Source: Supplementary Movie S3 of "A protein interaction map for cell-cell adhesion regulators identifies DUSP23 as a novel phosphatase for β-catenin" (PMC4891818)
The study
The authors map protein interactions of candidate regulators of cell-cell adhesion in MCF10A cells, a human mammary epithelial line, and use siRNA knockdown to test what one of them, the phosphatase DUSP23, does in adhesion.

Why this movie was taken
It belongs to a set of three time lapses of siRNA-treated cells plated as a suspension on glass coated with purified Fc-E-cadherin (over protein A, blocked with BSA), so that attachment to E-cadherin rather than to a matrix protein can be watched. The printed label, si-GFP, marks this as the control siRNA condition; the other conditions in the set are two siRNA duplexes against DUSP23. Single panel, transmitted light (phase contrast, 20X objective according to the methods), no fluorescent marker. The printed clock (h:mm:ss) runs from 0:01:30 to 22:52:07 over 56 frames, about 25 min apart if evenly spaced. A scale bar is drawn without a value; the related figure gives 50 µm, probably the same here.

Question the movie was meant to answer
How do control cells behave over about a day on an E-cadherin-coated surface, in attachment, shape and contact with one another?

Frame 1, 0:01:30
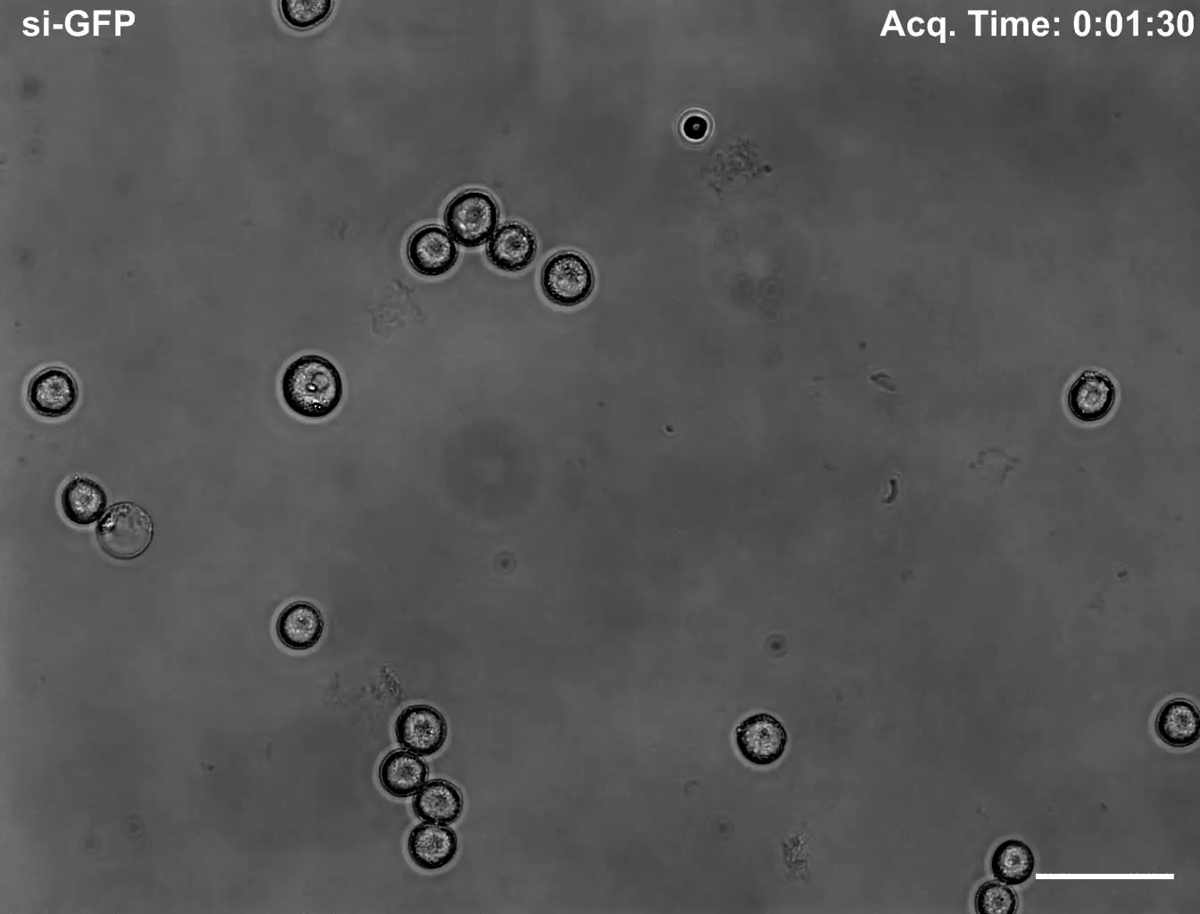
These MCF10A mammary epithelial cells have been separated into suspension and must rebuild their adhesions on glass coated with the extracellular part of E-cadherin. Normally, E-cadherin on one cell binds E-cadherin on its neighbour in a calcium-dependent way, and its tail recruits β-catenin and α-catenin, which couple the bond to actin. Here the coating plays the neighbour, so a cell can build a junction-like adhesion on its underside and, if actin polymerisation then pushes the membrane outward, spread over it. Integrins have no matrix supplied to them, although cells could later deposit their own. The cells can also bind each other, so coating and neighbours offer the same ligand. As the control siRNA condition, this gives the baseline for DUSP23 knockdown.

At 1.5 minutes the cells have settled but not spread: nearly all are spheres about 18 µm wide, assuming a 50 µm bar, with no lamellipodia, as expected while cortical tension dominates. Some are single; others sit in pairs or short chains, touching only at narrow points, so these contacts have not broadened into junctions. One frame cannot tell bound cells from resting ones. One pale, emptied-looking cell beside a neighbour has probably lost membrane integrity and died.

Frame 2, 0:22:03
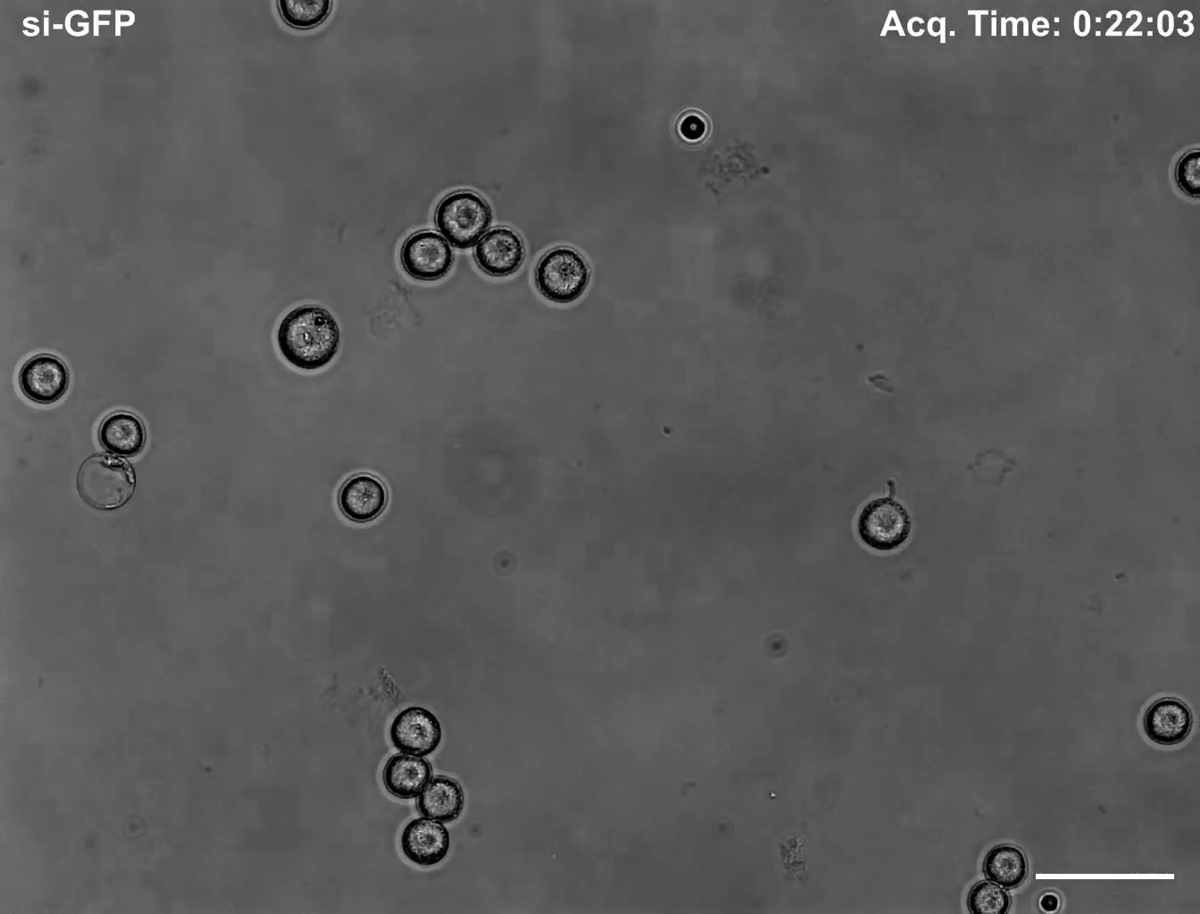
The control cells have not yet turned contact with the coating into spreading: after about 20 minutes all the intact ones are still round, with no lamellipodia. Several are not firmly held. The large single cell has shifted by nearly a cell width and other singles have moved farther or left the field, while debris on the glass stayed put. Without protrusions, these cells were probably carried or rolled by fluid, their E-cadherin bonds too few or too weakly coupled to actin to resist. The intact cell and its pale partner moved and turned together, so that pair is physically joined, though a dead partner makes passive sticking as likely as a cadherin junction.

The chain of four and the group of three barely moved as wholes. They may be better anchored, but at least one single cell also stayed. Inside the group of three the cells pivoted slightly closer, yet their contacts remain narrow, so cortical tension probably still outweighs adhesion there.

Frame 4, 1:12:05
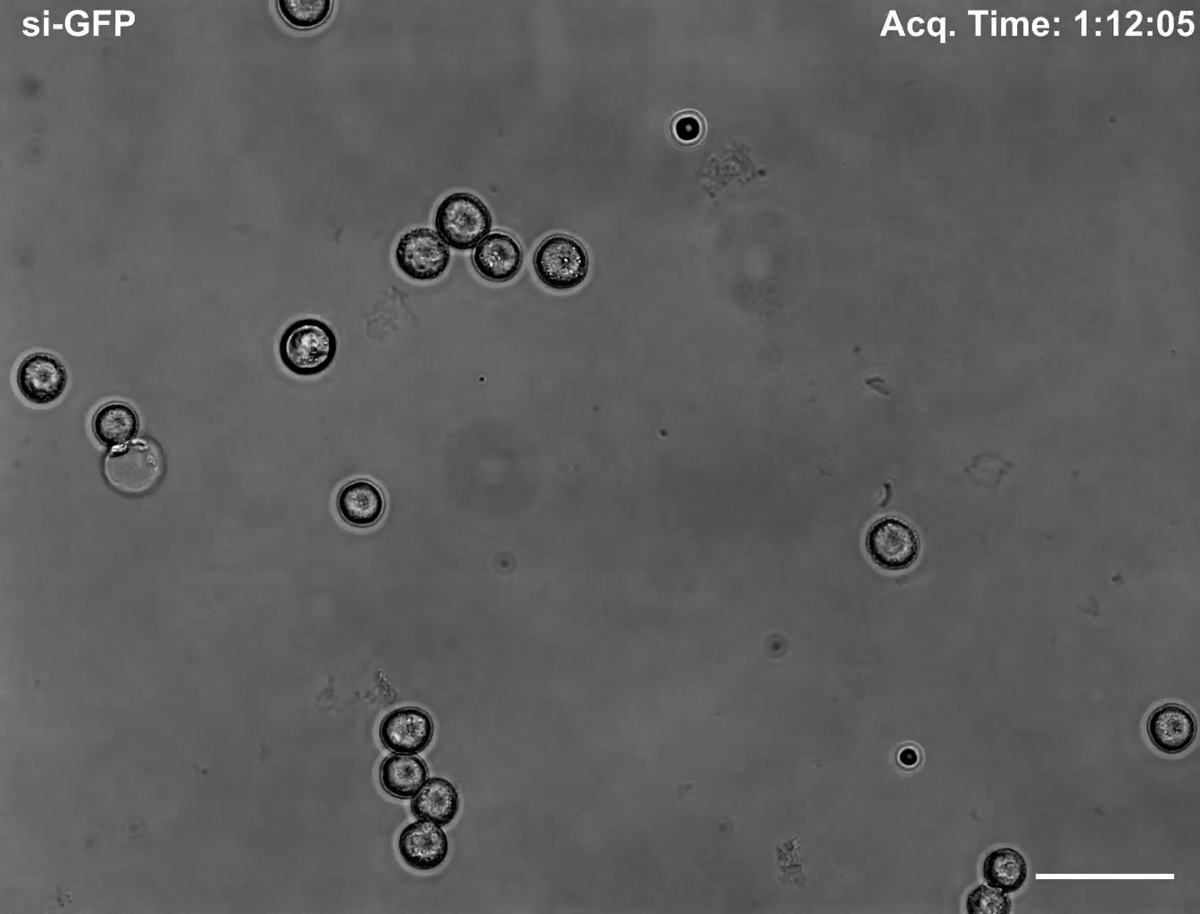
The control cells are now more firmly held but still not spreading. After 50 more minutes on E-cadherin, most remaining single cells have shifted by less than half a cell width, although one near the field's edge has gone. This fits a slow build-up of cadherin bonds, though weaker fluid flow would look the same. No lamellipodia appear, so any engaged E-cadherin has not yet triggered enough actin-driven protrusion to overcome cortical tension. The outer left cell of the group of three has widened slightly and its dark rim has thinned, possibly early flattening, but this is too small to call spreading.

The large single cell has instead narrowed by about 8%, from 22.4 to 20.7 µm, with a darker but not thicker rim and a coarser interior. It may be losing volume or under stress, although a change in its height or focus could contribute.

The emptied cell has swung around its intact partner, so it is held by that neighbour more than by the glass. Contacts in the clusters persist but stay narrow, without visible junction expansion.

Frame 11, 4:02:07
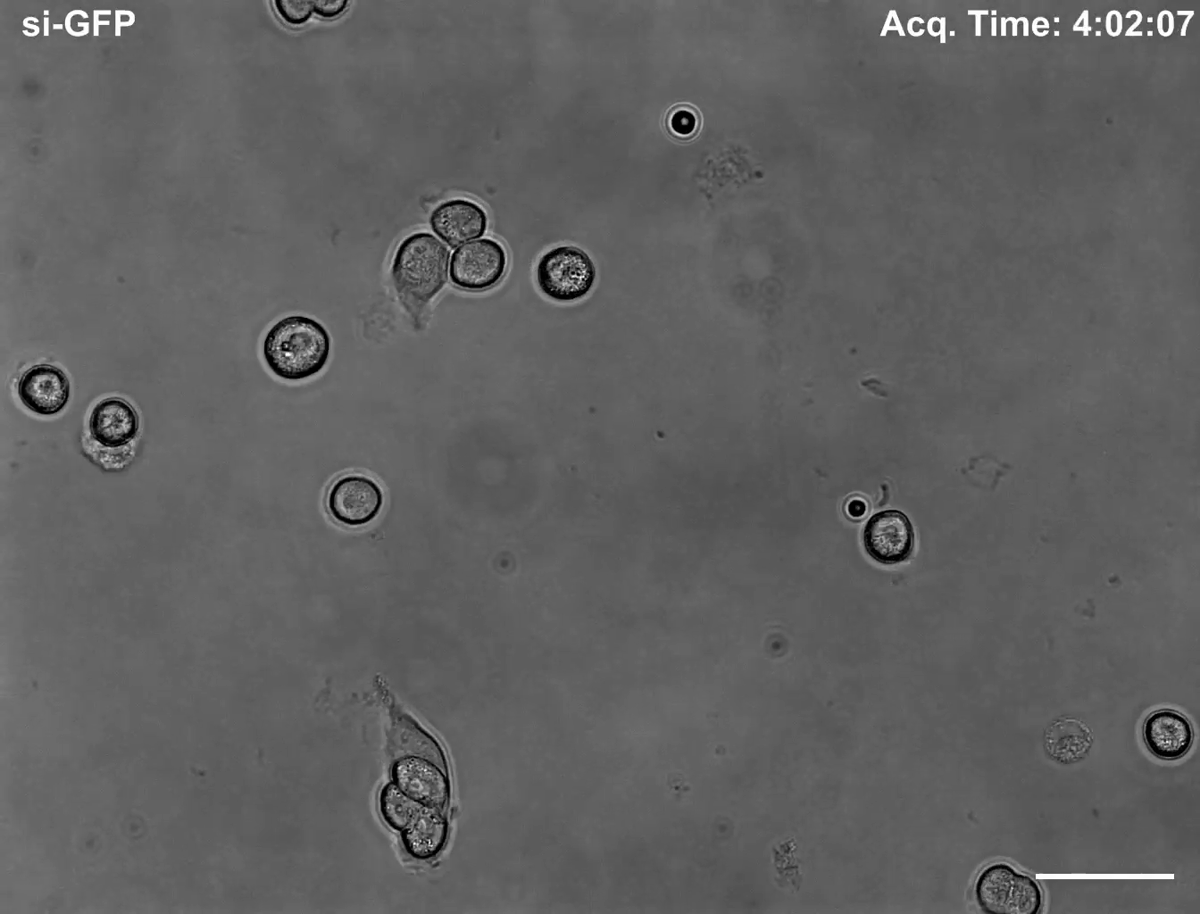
The control cells have crossed from holding on to spreading, first and most strongly where they touch other cells. Between about 2:22 and 3:22, cells in the chain of four and the group of three flatten and send out tapered protrusions, probably driven by actin polymerisation. Neighbours then pull together: the lower three cells of the chain pack tightly, and the pair near the bottom edge now shares a broad interface, as expected if cadherin junctions expand and cortical tension falls along them. The group of three also rearranges, so its contacts are not fixed.

Most single cells stay round. Several extend small protrusions between 1:42 and 2:22 that mostly withdraw, so they can protrude but do not stabilise it. The central single cell is an exception: since 2:52 its rim has thinned and it has widened from about 17 to 18 µm, a slight early flattening with no neighbour. Neighbours may therefore supply signal or anchorage without being strictly required. Both clusters' tips point toward residue on the glass, so integrin adhesion to deposited material remains possible.

The large single cell has rewidened after showing a prominent vacuole-like inclusion, so its earlier narrowing was not lasting volume loss. The dead partner has collapsed into a granular remnant.

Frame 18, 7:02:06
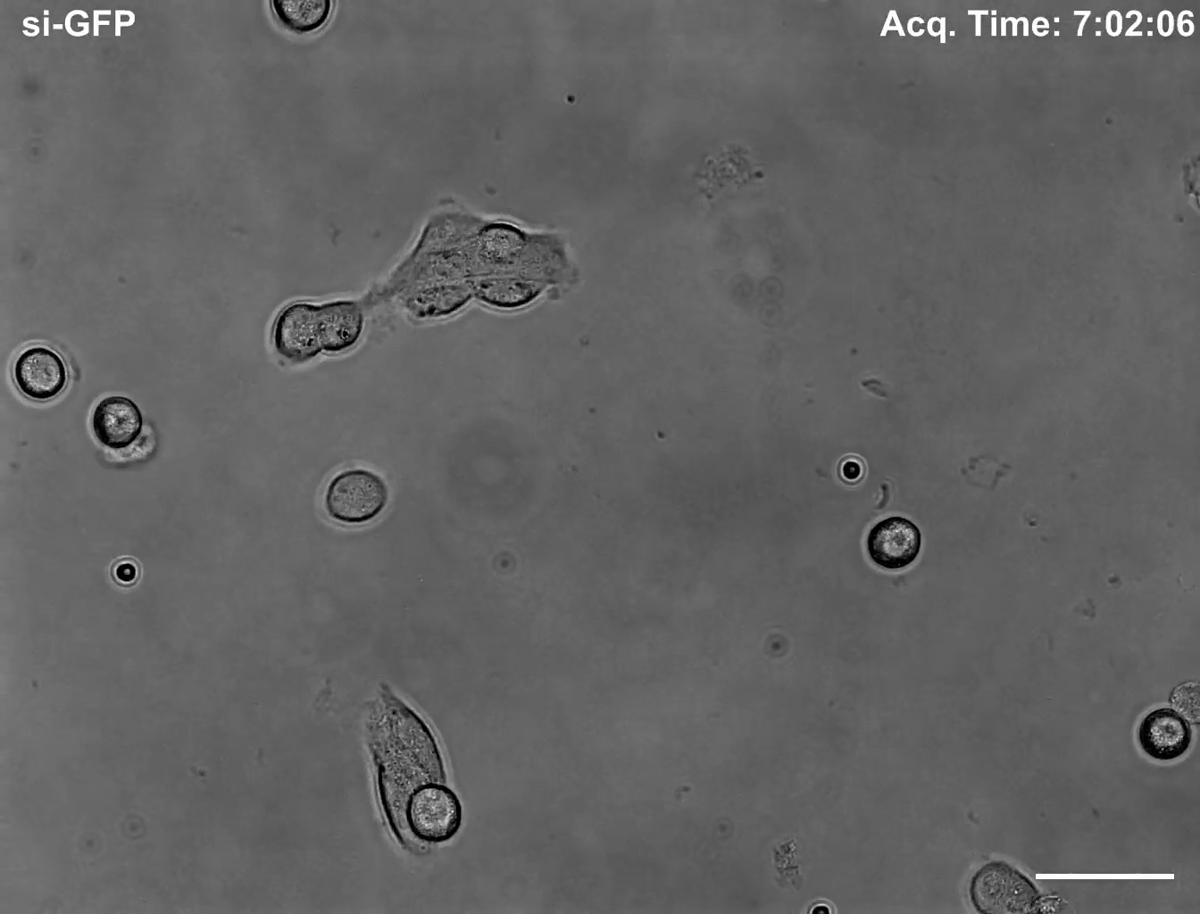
The control cells are now multiplying as well as joining, in a nearly synchronous burst. The large single cell is replaced by two smaller cells between 4:02 and 4:32, most simply by division, although mitosis itself fell between frames. Division fits its size and makes my earlier suggestion of stress unlikely. By 4:32 two half-volume-like cells have also appeared in the group of three, beside a member that has rounded up; by 5:02 two cells stand where that rounded one was, and two more where the single neighbour sat, so several cells probably divided there too.

These cells then bridge the gap and, by 6:12, flatten into one multicellular island with thin lamellae at its edges. Shared junctions have probably lowered cortical tension at the contacts while actin drives the free margins outward. The large cell's presumed daughters broaden their mutual contact and extend and retract protrusions; by 7:02 a thin process links them to the island.

The lower cluster has also flattened, apart from one round cell, which may be entering mitosis or losing its hold. Most isolated cells stay round, but the central one keeps widening, to about 20 µm with a thin rim and a faint skirt. A neighbour thus favours spreading without being required, and newly deposited matrix could contribute in both cases.

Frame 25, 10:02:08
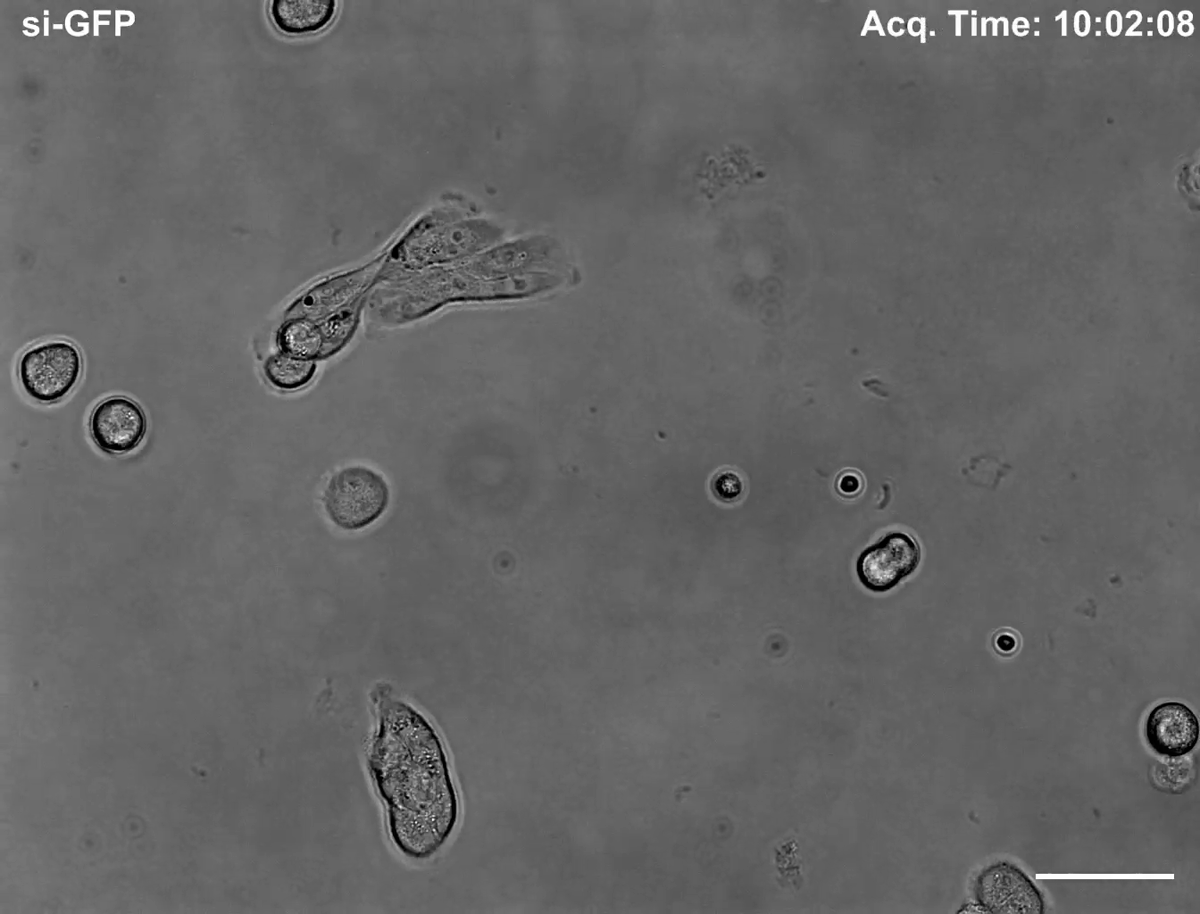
The control cells keep dividing, and their progeny mostly cling to one another rather than spread alone. The round cell on the lower cluster becomes two small cells by 7:22, supporting mitosis over loss of hold. By 10:02 that cluster is compact and smooth-edged, as if cadherin junctions and cortical tension were pulling it together.

Near 9:02 two isolated cells also divide: one gives two lobes, while the left one gives three, possibly a multipolar division. Both then draw back into compact bodies; junction compaction is likely, but failed cytokinesis is possible. Neither spreads, so a neighbour alone is not enough, at least within an hour.

The presumed daughter pair extends and merges with the island by 7:52. Cells at that end round again and rearrange, and a granular rounded cell at the tip at 9:02 is replaced by two small spheres by 9:32, probably another division. The island stretches into elongated strands meeting at a narrow crossing, so its junctions hold but remodel.

The central single cell goes on flattening alone, to about 21 µm, with its margin now fuzzy. Slow build-up of its own grip on the substrate, through cadherin or self-deposited matrix, could explain this.

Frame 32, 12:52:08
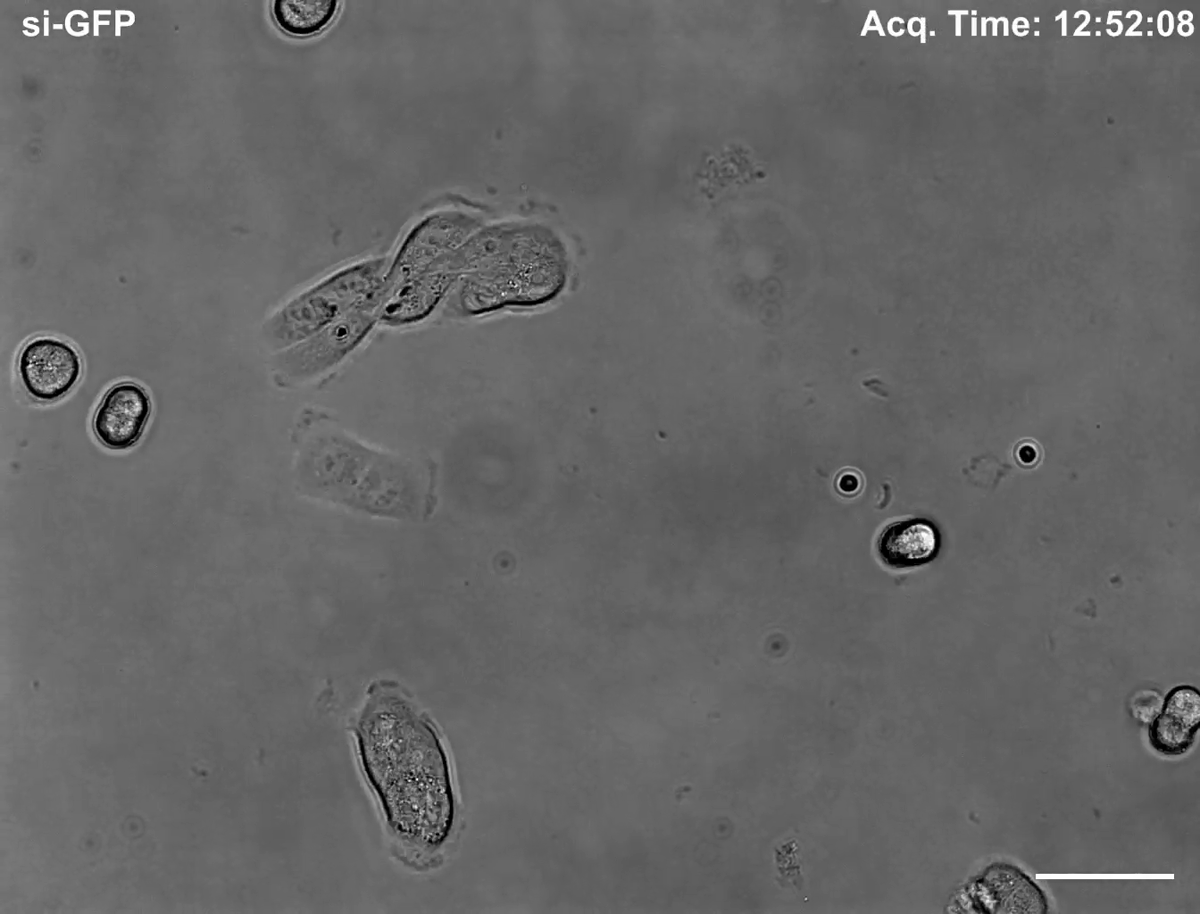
The control cells show most clearly here that division and spreading can go together, when the mother has already gripped the substrate. The flattened central single cell draws in to a thick-rimmed circle by 10:42, probably mitotic rounding; at 11:12 two daughters face each other across a cleft, and by 11:42 both have flattened. By 12:52 they form a thin joined sheet with ruffled lamellae at opposite ends, so actin is driving the free margins outward while the shared contact holds. In other work, MCF10A daughters re-spread into their mother's shape, attributed to adhesions and retraction fibres kept through mitosis [PMC7614879]; a similar memory may act here.

Other isolated cells enter division still spherical. The lower of the two left cells has split by 10:22, and the cell at the far right edge by 12:02; both pairs then press together and stay rounded. What differs is probably earlier grip, through cadherin or self-deposited matrix. The right-hand doublet alternates between round and lobed, so it may be tumbling, which weakens my failed-cytokinesis suggestion for that pair.

The island remodels into a flattened left pair and a more compact right group, joined at a narrow neck. The lower cluster stays compact but extends thin lamellae at both ends, so compaction does not prevent protrusion.

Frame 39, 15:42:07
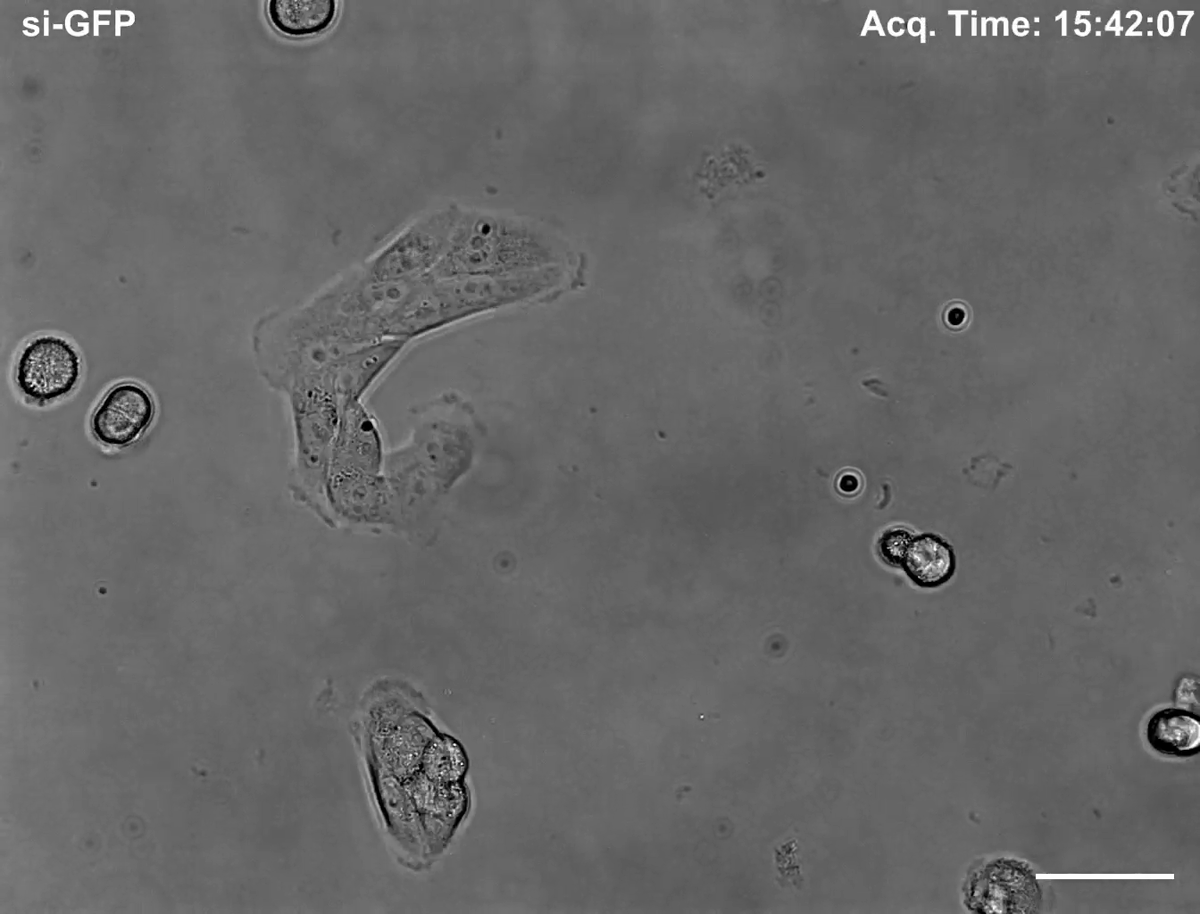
The control cells are now building one epithelial sheet from separately spread groups. The island's left end and the upper tip of the central daughter pair lie a short gap apart until 14:02. By 14:32 the left-end cells touch that tip, by 15:02 they have swung down along the pair, and by 15:42 a curved sheet runs through both. Its cells are flat enough for nuclei to show, the island's narrow neck is gone, and thin ruffled lamellae persist on its outer margins. New cadherin junctions probably hold the groups together while actin-driven protrusion and grip on the substrate spread them. The smooth concave inner edge suggests contractile actin tension shared across cells.

In the lower cluster, one cell rounds and bulges out by 15:22; two smaller round cells occupy that side by 15:42, so it probably divided without leaving its neighbours.

The rounded left cells still do not spread. The right-hand doublet looks like concentric circles at 14:02, then a large and a small sphere, supporting tumbling of stacked partners; unequal division or death of the smaller remains possible.

